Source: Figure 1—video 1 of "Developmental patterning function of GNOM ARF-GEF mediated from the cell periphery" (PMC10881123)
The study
GN is a regulator of ARF small GTPases, which act in membrane trafficking, and is needed for developmental patterning in Arabidopsis thaliana. The authors ask where in the cell GN acts, using live imaging, mutants and comparison with its close homologue GNL1, which cannot replace GN in development.

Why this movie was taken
It is part of the basic description of where GN is found, without drug treatment; a companion movie shows GNL1-GFP. Epidermis in the early elongation zone of a seedling root expresses GN fused to GFP under the GN promoter (GNpro:GN-GFP, wild-type background). There is one panel and one channel, in greyscale; brighter means more GN-GFP. TIRF microscopy shows mainly the plasma membrane and the cytosol directly beneath it; the illumination angle was adjusted for each sample. Frames are 1 s apart (200 ms exposure), and the printed clock runs from 00:01 to 01:40 (min:s). The file holds some repeated frames. Scale bar 10 µm.

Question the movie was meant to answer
How is GN-GFP distributed near the cell surface, and how does its signal behave over time?

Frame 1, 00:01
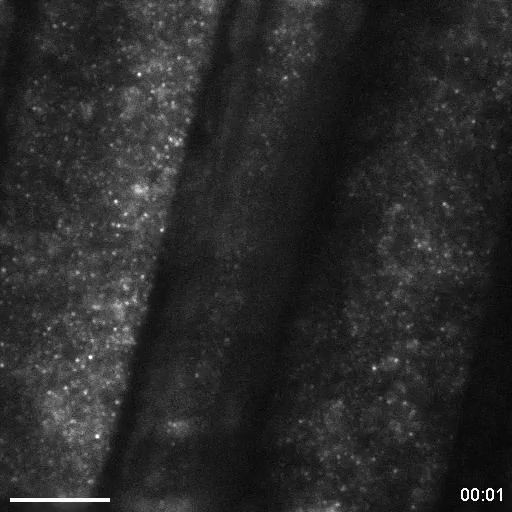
These are epidermal cells of a root entering rapid elongation, where membrane supply, endocytosis and placement of plasma-membrane proteins must keep pace with growth. GN helps control that traffic: ARF-GEFs cycle between cytosol and membranes, where they load GTP onto ARF, which then anchors in the bilayer and recruits coats and other effectors. Other work places GN at the Golgi and near the plasma membrane, and links its loss to disturbed auxin-transporter polarity and failed patterning. The movie asks whether GN occupies discrete sites at the cell surface, and whether those sites persist, move or turn over.

At this first time point GN is already concentrated in many small, near-diffraction-limited puncta scattered across the outer cell face, over a fainter haze that is probably cytosolic or out-of-focus GN. Puncta differ in brightness, so they probably hold different numbers of GN molecules. Some larger, blurred patches may be crowded puncta or Golgi/endomembrane bodies just beneath the surface. Dark bands mark where neighbouring cells curve inward to their shared walls, beyond TIRF reach; the dim middle cell probably also sits farther away, so its weak signal need not mean less GN. One frame cannot reveal lifetimes, nor separate membrane-bound structures from vesicles passing beneath.

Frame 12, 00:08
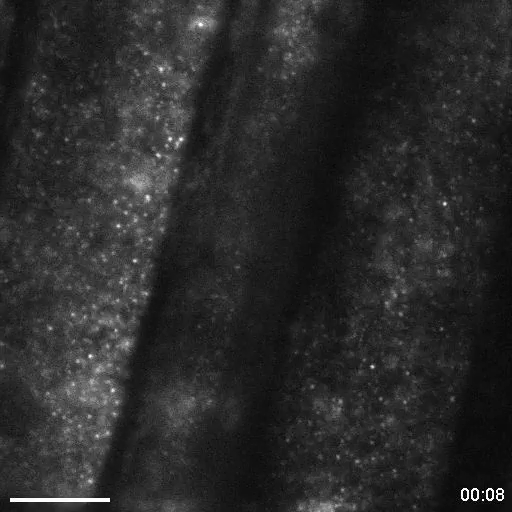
GN at the cell surface now separates into at least two behaviours. Some puncta hold their positions within about a punctum's width for the full 7 s: a tight group beside the left cell's side wall, several others in that cell, and isolated bright ones in the right cell. Freely diffusing protein or vesicles carried by streaming would not stay put, so these sites are probably anchored at the plasma membrane or cell cortex, although GN molecules could still exchange within them.

Other sites change their GN load or turn over. A bright punctum near the lower side wall of the left cell loses about 40% of its signal but stays in place; elsewhere in that cell some faint puncta disappear within 5 s and others become clear only by 00:03–00:05. The cells' overall brightness does not fall, so bleaching is an unlikely cause; GN recruitment and release, or arrival of a GN-bearing structure, could produce it. The blurred patches reshape within seconds, notably in the dim middle cell, which favours the earlier suggestion of endomembrane bodies moving in the cytoplasm beneath the surface.

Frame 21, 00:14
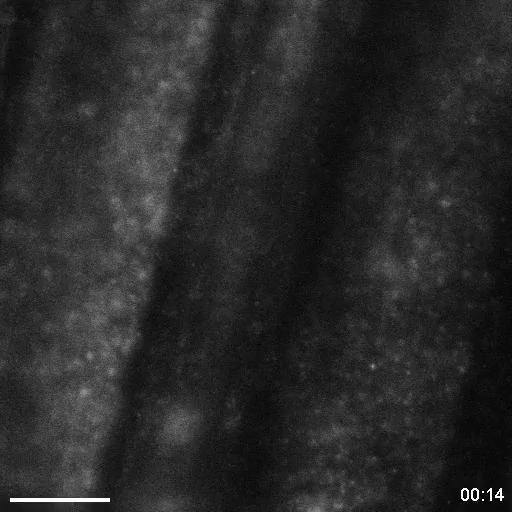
GN's surface sites persist and turn over as before until 00:13. Two isolated puncta in the right cell and one in the lower left cell keep their positions, extending their minimum lifetimes and favouring anchorage at the membrane or cortex. Near the left cell's lower side wall, a punctum becomes prominent by 00:11 and is still there at 00:13, another case of recruitment or arrival that bleaching cannot produce. The bright spot and patch at the top of that cell fade around 00:12.

The abrupt loss of sharp puncta at 00:14 is most likely a loss of focus, not GN leaving the membrane: puncta in neighbouring cells blur together within a second, and several long-lived ones remain as soft spots in place. Sites missing here should not be counted as ended.

In the dim middle cell, the lower patch became more compact before the blur and remains clear now, consistent with deeper endomembrane, perhaps a Golgi cluster gathering or drifting.

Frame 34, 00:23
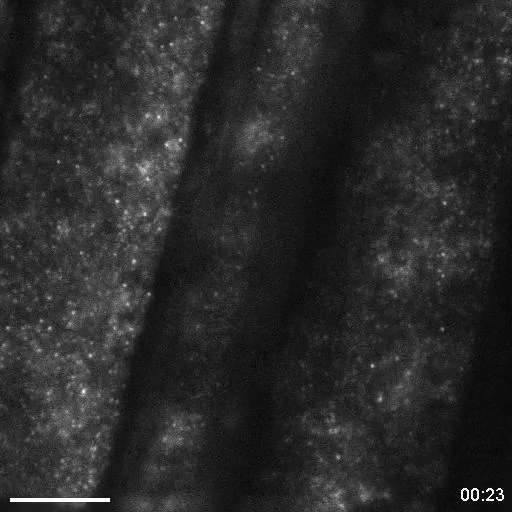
GN's surface sites outlast the blur. Sharp puncta return at 00:15 in several cells at once, including the two long-lived puncta in the right cell and the one low in the left cell, supporting a loss of focus at 00:14 rather than GN release. All three are still in place at 00:23, so their minimum lifetimes now exceed 20 s. The lower of the right-cell pair loses about half its signal by 00:20, but most puncta around it soften at the same moment, after the left cell has sharpened; a tilted focal plane explains this better than GN loss.

GN also strengthens at places it already occupied. By 00:20 a short row of puncta has become prominent in the lower left cell; two are still clear at 00:23, while the middle one has faded. All three positions already held GN in the first seconds, so these are lasting sites whose signal recovers, partly through refocusing, rather than new ones.

The middle cell's upper patch brightens and its lower patch becomes grainy, while cloud-like patches in the right cell rearrange within seconds. This fits mobile endomembrane passing under steadier surface sites, although refocusing may add to it.

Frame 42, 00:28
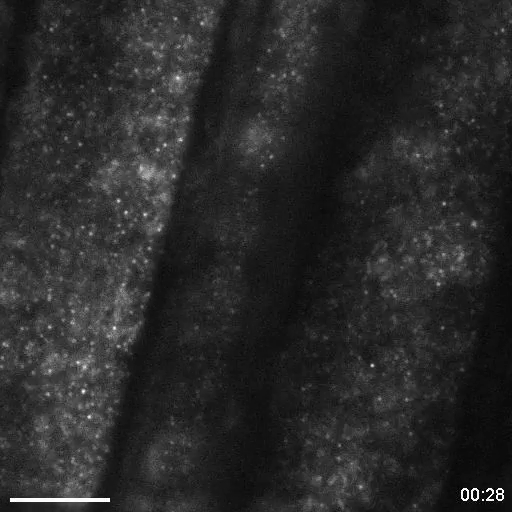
GN keeps a set of surface sites fixed while it gathers at some and is lost from others. In the left cell, near the wall facing the middle cell, two bright puncta hold their positions throughout. A third between them is faint at 00:23, grows bright by 00:26 and is still there at 00:28. Because it strengthens in place, progressive GN recruitment or capture of a GN-bearing structure is more likely than a vesicle passing through. A bright punctum further down the same side is gone by 00:25 while neighbours stay sharp, so focus or uniform bleaching alone cannot easily explain its loss.

The isolated punctum low in the right cell brightens around 00:27 without moving, so a fixed site's signal can recover, through GN exchange or a small focus change.

Beneath this cortex, GN-rich material moves faster: two clumps near the left cell's wall at 00:25 become an elongated streak by 00:27. Golgi or other endomembrane carried by streaming is a likely source, but without a marker its identity stays open.

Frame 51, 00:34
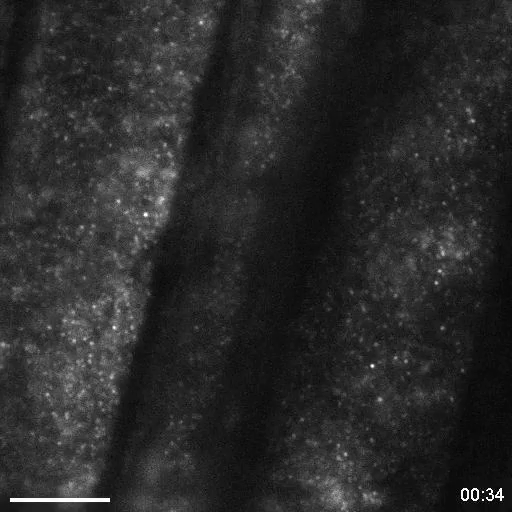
GN keeps cycling through fixed surface sites at different rates. In the left cell, of the three puncta beside the wall facing the middle cell, the one closest to the wall brightens in place by 00:29, peaks around 00:31 and is still strong at 00:34, while the middle one, described earlier as building up, weakens to roughly half of its 00:26 level. Opposite changes this close together are hard to explain by focus or bleaching; local gain and loss of GN fits better. Farther down that cell, a punctum is bright at 00:29–00:30, then dims to about 40% by 00:34 without vanishing or moving. In the right cell, the isolated low punctum never moves, and another below it strengthens in place by 00:33.

Beneath these sites, the GN-rich clouds rearrange: one near the left cell's wall softens, and another gathers at the bottom of the right cell. GN signal also thins from a short stretch along the left cell's wall, leaving a dark notch from about 00:31. A vacuole or other GN-free organelle may be displacing cytoplasm there, though a change in membrane contact is also possible.

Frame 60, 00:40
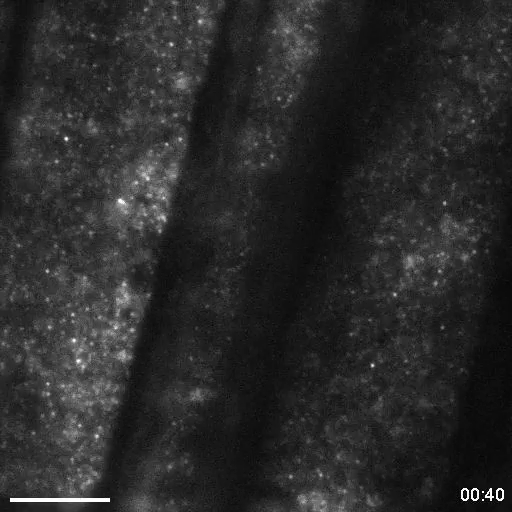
GN continues to leave some surface sites while building up at others. In the left cell, the punctum closest to the wall facing the middle cell falls to about half its signal by 00:37 but remains detectable in place, so GN leaves it only in part. Two puncta lower in that cell and one higher up strengthen around 00:38–00:39 and stay put; one of the lower pair is the site that had dimmed by 00:34, so GN can return to a place it has left. The right cell's isolated low punctum still has not moved, while the one below it has faded.

At 00:40 the left and middle cells sharpen together while the lower right cell softens, so focus contributes to what appears then. Next to the wall group, a site farther from the wall becomes much brighter and elongated, more than its neighbours do, perhaps because an endomembrane body moves in behind it. The notch now separates two GN-rich regions and shows small dark holes beside the wall, which GN-free organelles could make. In the middle cell, a diffuse streak seen by 00:38 looks like a compact clump, probably mobile endomembrane coming into focus.

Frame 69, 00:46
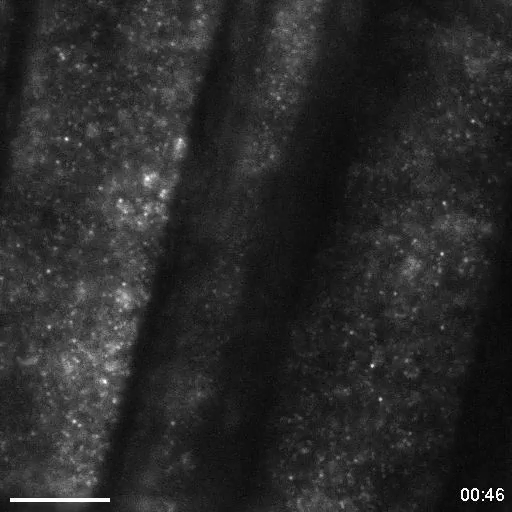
GN keeps its fixed surface sites while the material beneath them rearranges. In the left cell, the site that flared and elongated at 00:40 loses most of the excess by 00:41, yet stays in place through 00:46. This favours a GN-bearing body passing briefly behind it over lasting recruitment. The punctum closest to the wall, half-dimmed at 00:37–00:40, is strong again in the same place at 00:41–00:43, so GN refills a site it had partly left. The right cell's isolated low punctum still has not moved. Below it, a bright punctum is present by 00:44 and stays, perhaps GN returning to a site used earlier.

The notch beside the left cell's wall shrinks from about 00:42 and is largely filled with GN-containing haze by 00:44. Such quick reversal fits a GN-free organelle moving away and cytoplasm flowing back, though restored membrane contact is possible. GN-rich bodies gather along the wall above it by 00:46, while clumps in the middle cell and at the right cell's base soften. A crescent near the left cell's far side at 00:46 is probably endomembrane, perhaps a Golgi or endosomal compartment, but one outline cannot identify it.

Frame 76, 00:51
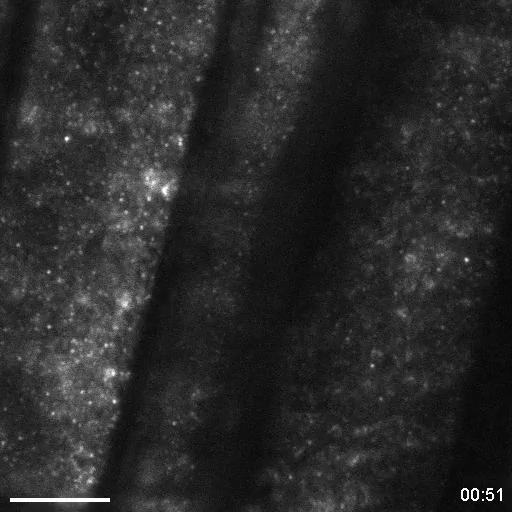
GN still holds fixed surface sites while its load at each changes. In the left cell, two puncta well away from the wall stay in register through 00:51, and another higher up brightens in place, by more than the general sharpening of that cell at 00:50. In the right cell, a punctum near the far side has been gaining signal in place since about 00:44, roughly doubling by 00:50–00:51, which fits GN recruitment or arrival of a GN-bearing structure. The long-lived low punctum persists but dims by about a third at 00:50, and the one below it loses part of its signal from 00:47 without disappearing. Many puncta in the lower right cell soften at 00:50–00:51 as the left cell sharpens, so uneven focus or membrane contact may explain the later dimming.

Beneath the left cell's surface, GN-rich bodies gather beside the wall. One shows a curved, partly open outline at 00:50 and looks compact a second later, probably a Golgi or endosomal compartment turning or reshaping. The far-side crescent of 00:46 is gone by 00:47, supporting mobile endomembrane rather than an anchored site.

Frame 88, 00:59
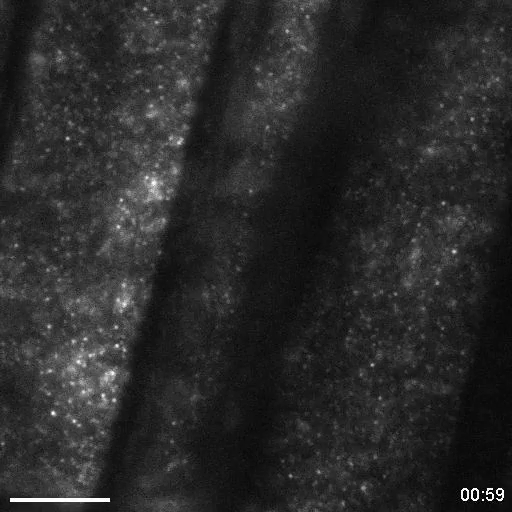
GN at the cell surface now shows a third behaviour, directed displacement. In the right cell, the bright punctum near the far side stays put until 00:53, then shifts stepwise by about 1.4 µm toward the cell's interior by 00:57 and remains there at 00:59. Its intermediate positions favour one moving GN-bearing structure over one site fading as another forms, while the long-lived low punctum stays fixed, ruling out whole-sample drift. Its earlier gain in place was therefore probably arrival of a vesicle or small endomembrane body that paused at the surface and was then carried on, perhaps along actin.

In the left cell, an isolated bright punctum loses about 40% of its signal over 00:52–00:55 without moving, then regains most of it by 00:57. Fixed neighbours stay sharp, so a partial loss and return of GN at one site is plausible, though a body passing behind it would look similar. The paired bodies beside the wall become a curved form at 00:52–00:53, then a looser cluster, consistent with endomembrane reshaping.

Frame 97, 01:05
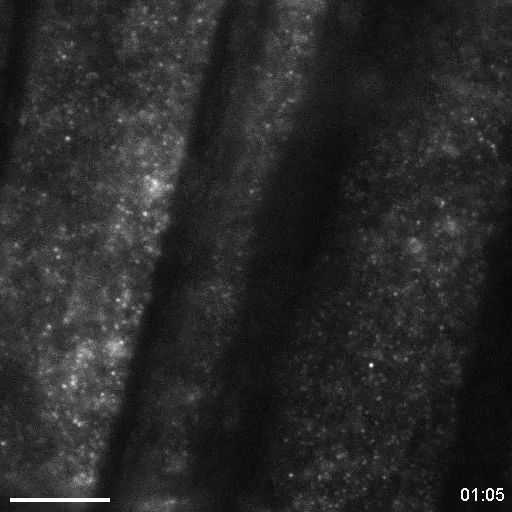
GN builds up at two fixed surface sites while an endomembrane body travels beneath the cortex. In the left cell, beside the wall facing the middle cell, a punctum barely detectable at 00:59 is bright by 01:01, strongest around 01:02–01:04 and weaker by 01:05 without moving. It occupies the same spot, within about 0.2 µm, as the punctum closest to the wall that was bright at 00:29–00:36, so GN has gone back to a lasting site. In the right cell, the long-lived isolated low punctum itself brightens in place until it far outshines its neighbours at 01:05. Nearby fixed puncta do not rise with it, so a local gain of GN is likely, though slightly sharper focus may add to it. The punctum that moved earlier no longer stands out at its stopping place.

A compact GN-rich body in the lower left cell glides along the wall toward the upper clusters, about 3 µm in 6 s. This steady run of roughly 0.5 µm/s past stationary puncta fits a Golgi or endosomal body carried by actin–myosin transport, though no marker identifies it. The cluster ahead of it stays put, but loosens into separate puncta by 01:05.

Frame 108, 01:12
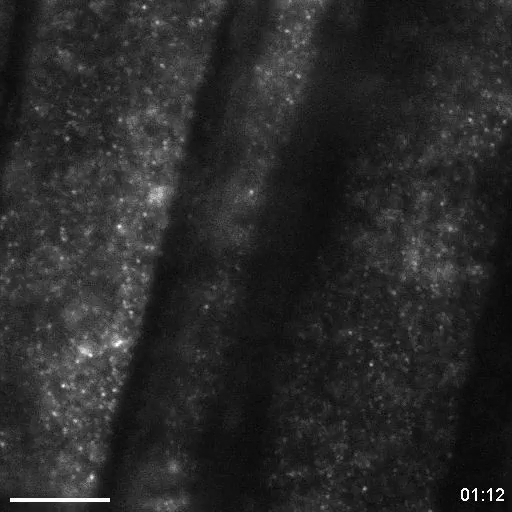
GN rises and falls at fixed surface sites, and the bodies beneath them change shape. In the right cell, the long-lived low punctum that peaked at 01:05 loses almost half its signal by 01:07 and is weakest at 01:08, then settles at about half its peak, still unmoved and bright. Nearby fixed puncta dim by a smaller fraction, so GN release probably contributes. The minimum at 01:08 comes as the left and middle cells snap into sharper focus and the lower right cell softens, so part of the loss is optical. The same shift adds to two gains: a middle-cell punctum already present at 01:00 becomes prominent by 01:08–01:09, and a left-cell site near the wall strengthens by 01:09 and remains through 01:12.

Lower in the left cell, a GN-rich body beside the wall, probably the one that glided earlier, now stays put. It changes from a rounded clump to a short rod at 01:06–01:07, then rounds up again by 01:09. A tilting Golgi disc could do this, though aligning smaller bodies could too. The upper cluster tightens by 01:12, while the right cell's two clumps merge into a grainy cloud, supporting mobile endomembrane.

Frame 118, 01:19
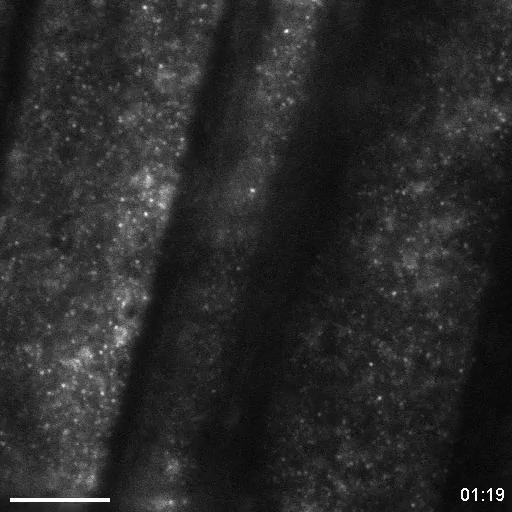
GN's fixed surface sites outlast the restructuring of endomembrane around them. In the left cell, the compact cluster high beside the wall opens into a rounded outline with a dimmer centre by 01:15, then loosens into clumps and sharp puncta by 01:19. A Golgi disc turning face-on, or several bodies spreading apart, could do this. Lower down, two GN-rich bodies become grainy; the one at the wall is compact and bright at 01:17, then softens. A small dark hole beside it at 01:19 probably marks another GN-free organelle. A punctum between these clusters never moves.

In the right cell, the upper of the two puncta followed since the start flares at 01:17 and falls back by 01:19, whereas one below the isolated long-lived site is prominent again by 01:16–01:17 and remains. The long-lived site stays in place. In the middle cell, the punctum noted at 01:11 persists and another brightens above it, helped by a focus step at 01:14 that sharpens the left and middle cells. The right-cell gains come after that step and are not synchronised, so they favour local GN recruitment or capture of GN-bearing structures over refocusing.

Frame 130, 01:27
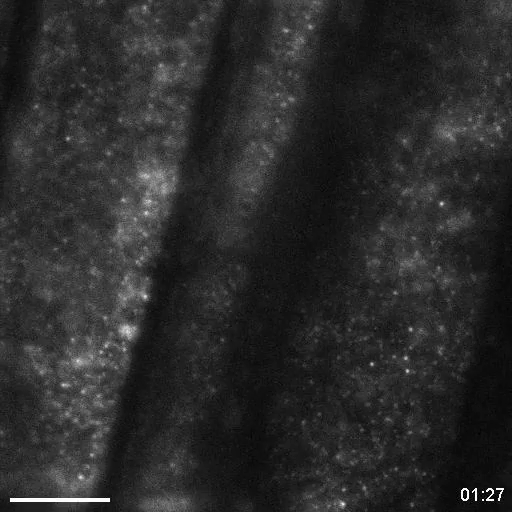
GN-bearing puncta form a line under the left cell's outer face. Low in that cell, a row of puncta extends inward from the GN-rich body beside the wall by 01:19–01:21. With a diffuse streak between them it becomes a nearly continuous line about 7 µm long at 01:23–01:24. The streak breaks into patches at 01:25 and softens by 01:27, while the wall-side body stays put. The puncta nearest that body hold their positions to within about 0.2 µm and do not travel along the line, so they behave like fixed surface sites that happen to be aligned; the streak may be endomembrane or a cytoplasmic strand passing beneath. The upper cluster meanwhile tightens by 01:23 and then softens.

In the right cell, the long-lived low punctum still holds its position. The one below it is lost by 01:23. Three puncta nearby become prominent between 01:25 and 01:27, fitting GN recruitment or arrival, and the upper of the two long-followed puncta, nearly gone since 01:20, returns to full brightness in place at 01:27. The middle cell's bright punctum fades gradually from about 01:20, while focus softens in the left and middle cells, so GN release there is uncertain.

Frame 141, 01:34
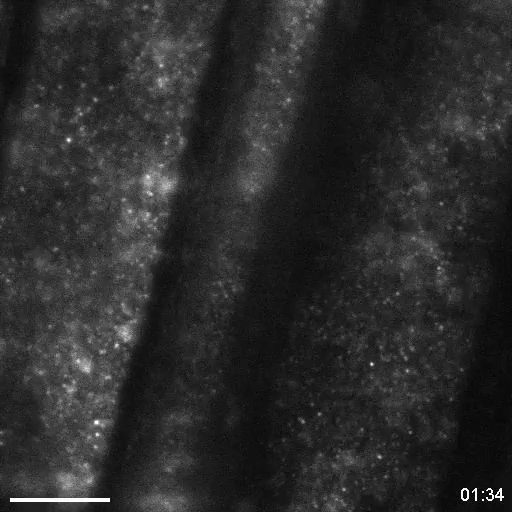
GN's aligned sites in the left cell persist, while endomembrane beside them reshapes. Focus in the left and middle cells drifts to its softest around 01:29 and recovers at 01:30, when the row beside the wall-side body is sharp again. One of its puncta can be followed through the blur in the same place, so the row was not rebuilt, and again nothing is seen moving along it. Deeper in the cell a diffuse patch is a short streak by 01:31, then an oval clump at 01:34. The wall-side body stays put and compact until 01:33, then loosens; another body higher in the cell is compact at 01:30–01:31 and spreads into puncta by 01:34.

Surface sites change independently. In the right cell the long-lived low punctum remains bright, and its three recent neighbours fluctuate but are still present at 01:33, so those GN associations have lasted at least 6 s. In the left cell, an isolated punctum looks stronger by 01:31, largely because focus recovers. Two puncta near the lower wall become prominent by 01:33, after the refocus; one nearly triples there in two seconds, fitting local GN recruitment or arrival.

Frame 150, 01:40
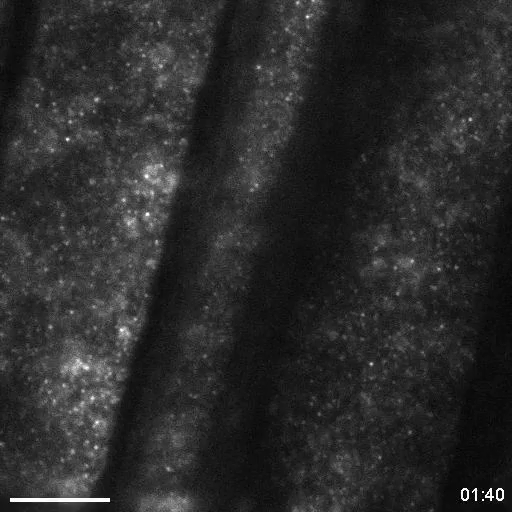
GN stays at the left cell's aligned sites to the end. At 01:35 a chain of small puncta, about 3 µm long, runs from the wall-side body toward the deeper clump; at least two sit where row puncta were at 01:23, and they remain detectable in place until about 01:39. The recurrence is therefore of fixed sites, not of bodies seen travelling a route. The clump spreads into a grainy cloud, tightens at 01:39 and loosens again, as mobile endomembrane would.

The right cell's long-lived low punctum ends the movie in place, somewhat dimmer, after 99 s, whereas the pair near the left cell's lower wall fades from 01:34. Another left-cell site, below the upper cluster, brightens without moving and doubles over 01:37–01:40. It is the site closest to the wall that was bright at 00:29–00:36 and again at 01:01–01:05, so GN has refilled the same place once more. Several middle-cell puncta stand out from 01:37, but that cell sharpens then, so focus may contribute.

Overall, GN occupies anchored surface sites, some emptied and refilled repeatedly and some lasting the whole movie, above mobile, probably endomembrane, bodies. What it does at these sites remains open here.

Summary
GN, a GEF that activates ARF GTPases on membranes, was concentrated in discrete sites at the epidermal cell surface over a weaker, probably cytosolic haze. At least 20 sites could be followed for a minute or more; an isolated one low in the right cell lasted from 00:01 to 01:40, creeping about 0.5 µm at most. Other sites lost and regained GN in place: one left-cell site beside the wall was bright at 00:29–00:36, barely detectable at 00:59, bright again at 01:01–01:04 and once more at 01:40. The long-lived right-cell site itself rose by about half to a peak at 01:05 and fell back by 01:08. Focus drifted and was reset several times (00:14–00:15, 00:40, 00:50, 01:08, 01:14, 01:30, 01:37), so gains and losses at those moments are not reliable GN changes. The cells' mean brightness did not fall, so bleaching explains little.

Beneath the surface, larger GN-rich bodies, probably Golgi or endosomal compartments, clustered and changed shape, and one glided at roughly 0.5 µm/s (00:59–01:05). Fixed sites beside this moving material suggest anchorage to membrane or cortex, with GN probably exchanging at individual sites.

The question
GN-GFP is distributed as many small puncta of unequal brightness, with larger, mobile patches beneath them; the frames at 00:01, 00:28, 00:51, 01:12 and 01:40 show this in all three cells. Many puncta are static and some last the whole movie, while others appear or fade within seconds, often at places occupied before; 00:15–00:28 and 00:59–01:09 show both.

The movie answers clearly that GN forms discrete, mostly stationary sites near the surface. It answers their dynamics only partly: focus shifts and bodies passing behind sites blur lifetimes and intensities. TIRF alone cannot prove plasma-membrane attachment, and the movie does not show what GN does there or how GNL1 differs.

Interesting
1. GN reloads at lasting sites. Besides the wall-side site above, of 80 puncta that appeared in the left cell after 00:40, away from most of the abrupt refocusing, 24 were at places GN had occupied earlier, against about 4% expected at random nearby positions. This suggests persistent platforms with exchanging GN. Confidence in the recurrence is fairly high, but moderate for exchange rather than depth changes. Single-punctum FRAP with a plasma-membrane reference marker would test it.

2. Some fixed sites are aligned. A row in the lower left cell (01:19–01:39) held its positions and showed no movement along its length. An underlying cortical filament or membrane contact could order it, or chance. Confidence in the fixed positions is fairly high, but low for a cause. Imaging GN with actin, microtubule and ER markers, then depolymerising each filament system, would test it.

3. Not every stationary punctum is anchored. A right-cell punctum gained signal from 00:44, stayed put until 00:53, then shifted about 1.4 µm by 00:57. It may be a vesicle that tethered briefly and was released. Confidence in the movement is fairly high, but low for its identity. Faster two-colour TIRF with vesicle markers, plus tracking, would separate it from fixed sites.

